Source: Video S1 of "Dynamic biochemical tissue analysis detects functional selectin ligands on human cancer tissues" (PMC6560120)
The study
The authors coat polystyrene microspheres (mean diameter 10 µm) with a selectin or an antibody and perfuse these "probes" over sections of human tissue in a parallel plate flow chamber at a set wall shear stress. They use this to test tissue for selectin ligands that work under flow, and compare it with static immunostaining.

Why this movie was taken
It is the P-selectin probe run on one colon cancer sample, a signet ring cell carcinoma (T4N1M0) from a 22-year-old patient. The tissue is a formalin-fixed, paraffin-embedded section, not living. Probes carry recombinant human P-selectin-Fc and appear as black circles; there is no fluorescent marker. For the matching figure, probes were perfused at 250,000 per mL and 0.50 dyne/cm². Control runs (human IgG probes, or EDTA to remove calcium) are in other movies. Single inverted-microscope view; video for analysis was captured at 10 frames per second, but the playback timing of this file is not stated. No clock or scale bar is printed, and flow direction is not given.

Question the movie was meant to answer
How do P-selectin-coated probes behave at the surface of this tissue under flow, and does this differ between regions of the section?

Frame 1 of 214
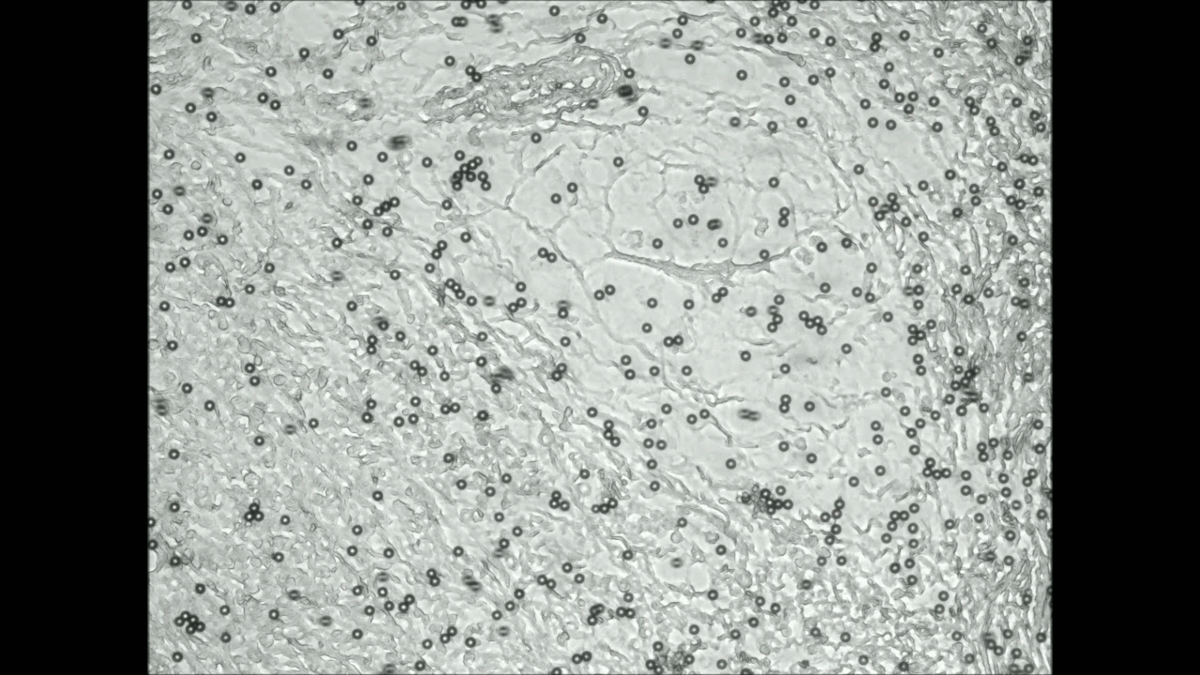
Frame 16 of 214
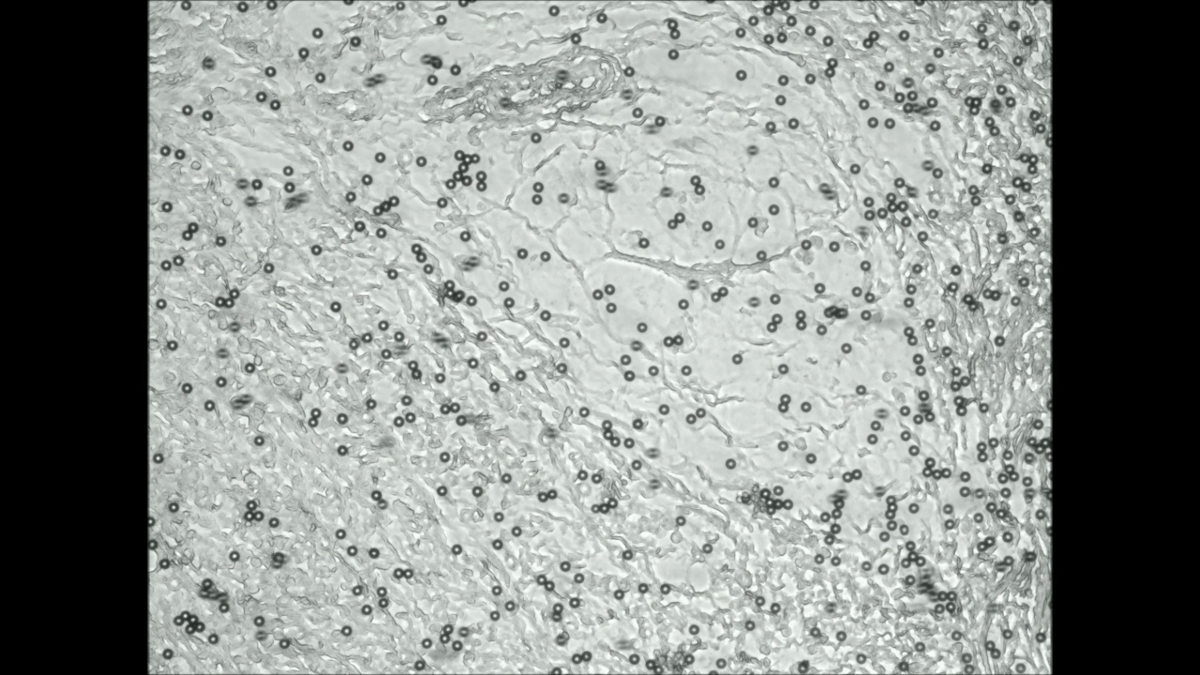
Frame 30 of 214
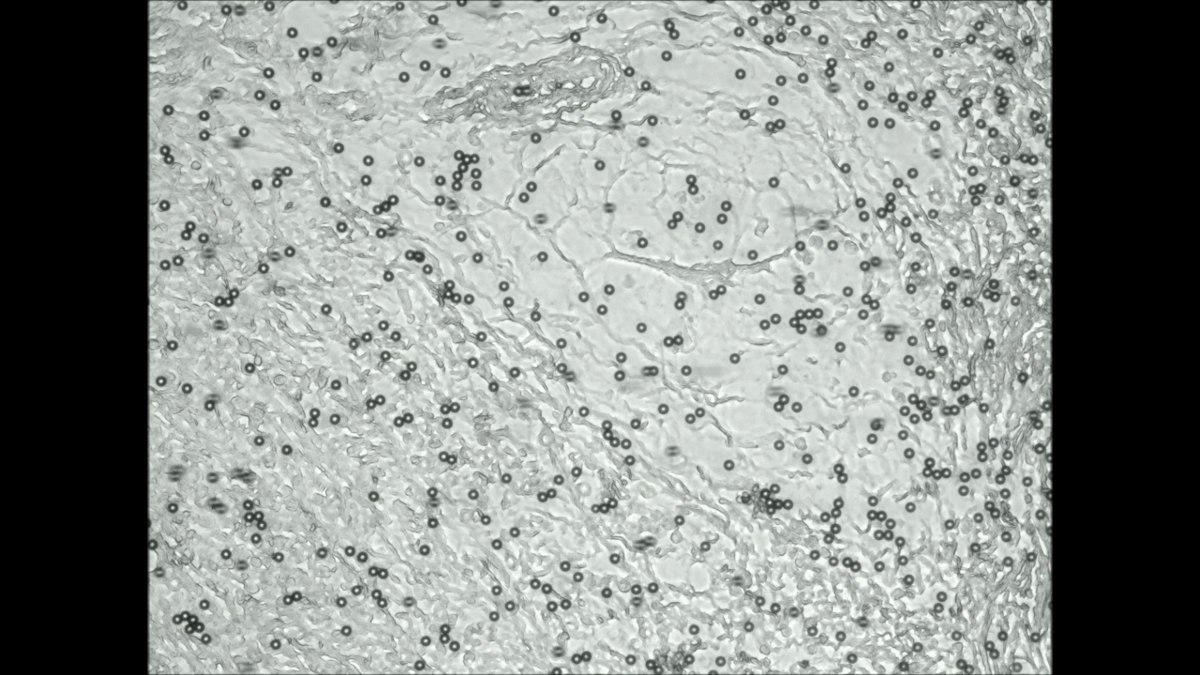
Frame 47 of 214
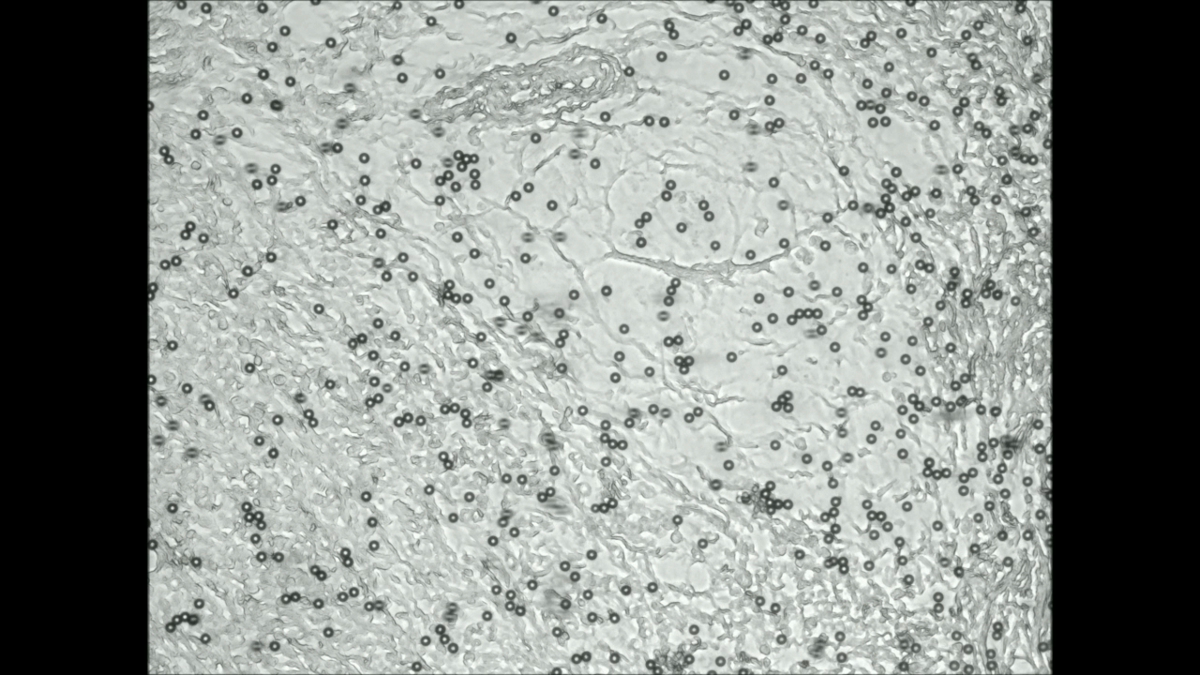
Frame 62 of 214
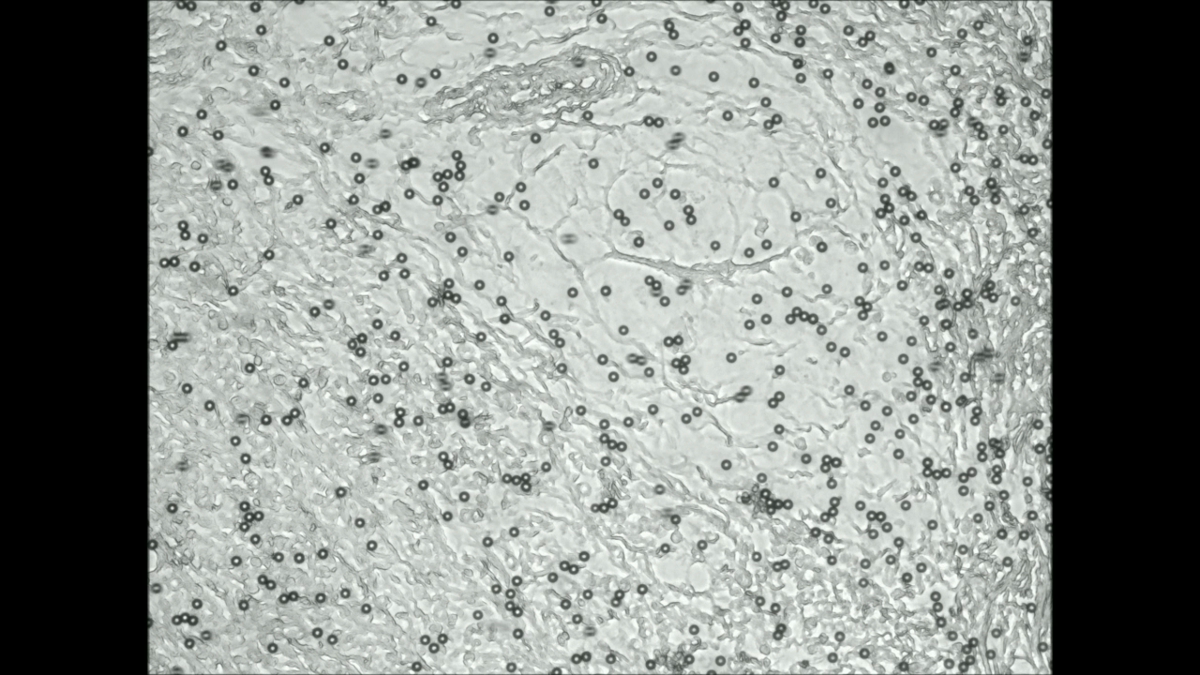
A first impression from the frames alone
Rolling is slowest at the upstream edge, which could reflect sorting of probes as well as tissue ligand. The notes measure median advance per ten frames rising from 0.08 diameter at the upstream dense edge to about 0.2 in the middle and 0.28 over the left tissue, while free-probe speed differs by only about a tenth. The obvious reading is more ligand or relief upstream. A less obvious one is chromatographic sorting: the best-coated probes meet tissue first and stay, leaving weaker binders to roll downstream. One movie with one flow direction cannot separate tissue position from distance travelled.

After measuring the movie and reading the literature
Beads pause longer at one tissue margin
In this one movie, P-selectin-coated beads advance least on the dense upstream margin of a tumour section because they spend more time stopped there, but the pattern is patchy rather than a smooth gradient along the flow, and beads that move show little sign of being individually more or less sticky.

The first reader saw beads roll slowest at the upstream right edge and faster toward the left, and suggested that the stickiest beads may be filtered out upstream. Two deciding tests, reversing the flow and measuring coat on recovered beads, cannot be run from these files.

The slow margin is real in this one movie: a median 0.049 diameter per ten frames, against 0.12-0.20 over most of the field. The smooth rise to 0.28 is not. Advance peaks at x 300-450 and falls at the far left to 0.079, or 0.161 without immobile beads. Other sticky patches lie bottom-centre and mid-left.

The margin differs in stopping: 60% of bead-frames there are arrested, against 34-46% elsewhere. Counted by bead the difference is small. At the margin 96 of 149 beads arrest at least once, against 79 of 123 in the next band, and 23 of 149 hardly move, against 11 of 70 at the far left. Beads completing a diameter do so no more slowly at the margin.

Sorting needs beads that differ stably. Among beads that travel I found little of this: a bead's transit times correlate 0.20 between adjacent diameters and 0.03 two apart (210 beads), and early arrest does not predict later arrest (267 beads). The paper's coat histogram for P-selectin beads is narrow (Fig S2). Long tracks move a median 29 px of a 900 px field. Site effects are seen: different beads share transit times within half a diameter (0.19, 100 bead pairs, p 0.002), but not beyond about one diameter.

A tissue cause is inferred, not shown. Only 6 of 18 beads sped up after leaving the margin, and 12 slowed. Completed transits were faster on rougher tissue, and smoother parts of the margin remain stickier. Landings and moving objects decline downstream, which would fit upstream capture. Beads that never travel cannot be tested for memory, so I leave sorting at about 7%.

No gradient along the flow appears in the 3 testable movies; one of them, S4, has a slow right edge.

Fig 7a of the source paper shows beads denser at this margin with two other selectin probes as well, but in what I read the paper does not report speed or arrest by position. The nearest paper, from the same group, maps patchy rolling velocity of L-selectin beads on signet ring cell carcinoma (PMC5345883). What remains new is small: arrest with P-selectin, and a bead-memory test that gives sorting little support.

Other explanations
1. Sorting by probe coating (about 7%). For: possible landings fall 28 to 16 and moving/blurred dark objects 17.4 to 9.5 per frame, right to left (counts contaminated by clusters and broken tracks); no within-bead speeding up. Against: transit times of one bead correlate 0.20 [0.15,0.25] between adjacent diameters but 0.03 [-0.04,0.10] two apart (210 beads) and 0.06 [-0.01,0.14] three apart; arrested fraction in the first half of a track does not predict the second half (rho 0.09, p 0.15, 267 travelling beads). Fig S2 shows a narrow P-selectin coat peak without a visible weak tail (one representative histogram). Long tracks travel a median 29 px of a 900 px field. The far left is slow again. Bead ICC is 0.11, small but not zero. UNTESTED: beads that never travel.
2. Measurement effects as main cause (about 25%). The median depends on the immobile fraction, beads counted once show little difference, fast tracks break, and beads leave at the left edge. False tissue detections are not the cause in the 21 long-immobile tracks: all were beads.
3. Crowding (below 5%): isolated beads show the same excess.
4. Chamber hydrodynamics (below 5%): no smooth trend in the 3 testable movies. Free-probe speed was not re-measured.

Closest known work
PMC5345883 (opened), nearest: same group and assay, L-selectin beads on SRCC at 0.50 dyn/cm2; Fig 5 (read as text, not viewed) is a contour map of rolling velocity from 20 beads with local slow and fast areas, read as heterogeneous ligand. Same: patchy, position-dependent rolling on SRCC. Left as new here: P-selectin, arrest rather than speed, and the bead-memory and same-site tests in one movie.
PMC5663538 (opened): adhesion chromatography of cells on selectin channels; says firm adhesion upstream of the imaged field may lower measured rolling. Same: the upstream-retention idea. Differs: cells, uniform channel, pulse input.
PMC3110418 (abstract only): cell separation by rolling on receptor patterns.

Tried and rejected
Windowed within-bead regression on position (negative slopes): biased by beads that stop; replaced by completed transits, whose slope is null overall (0.087 ln units per 100 px [-0.12,0.29], 371 beads) and slower downstream for x>600 (0.35 [0.01,0.78], 187 beads), against speeding up. Two texture maps contaminated by stuck beads; top quartiles (about 0.6) not used. Within-bead arrest against texture in a check was not significant (0.04 [-0.02,0.10]). First S4/S7/S9 pass used a lax cut; repeated in a check. HECA-452 registration failed (error 0.999), so its unregistered density comparison with arrest (rho -0.40) is not used; P-selectin bead density against arrest was not significant (rho 0.18, p 0.34). Same-place correlations of checks could include fragments of one bead; replaced by beads that rolled through.

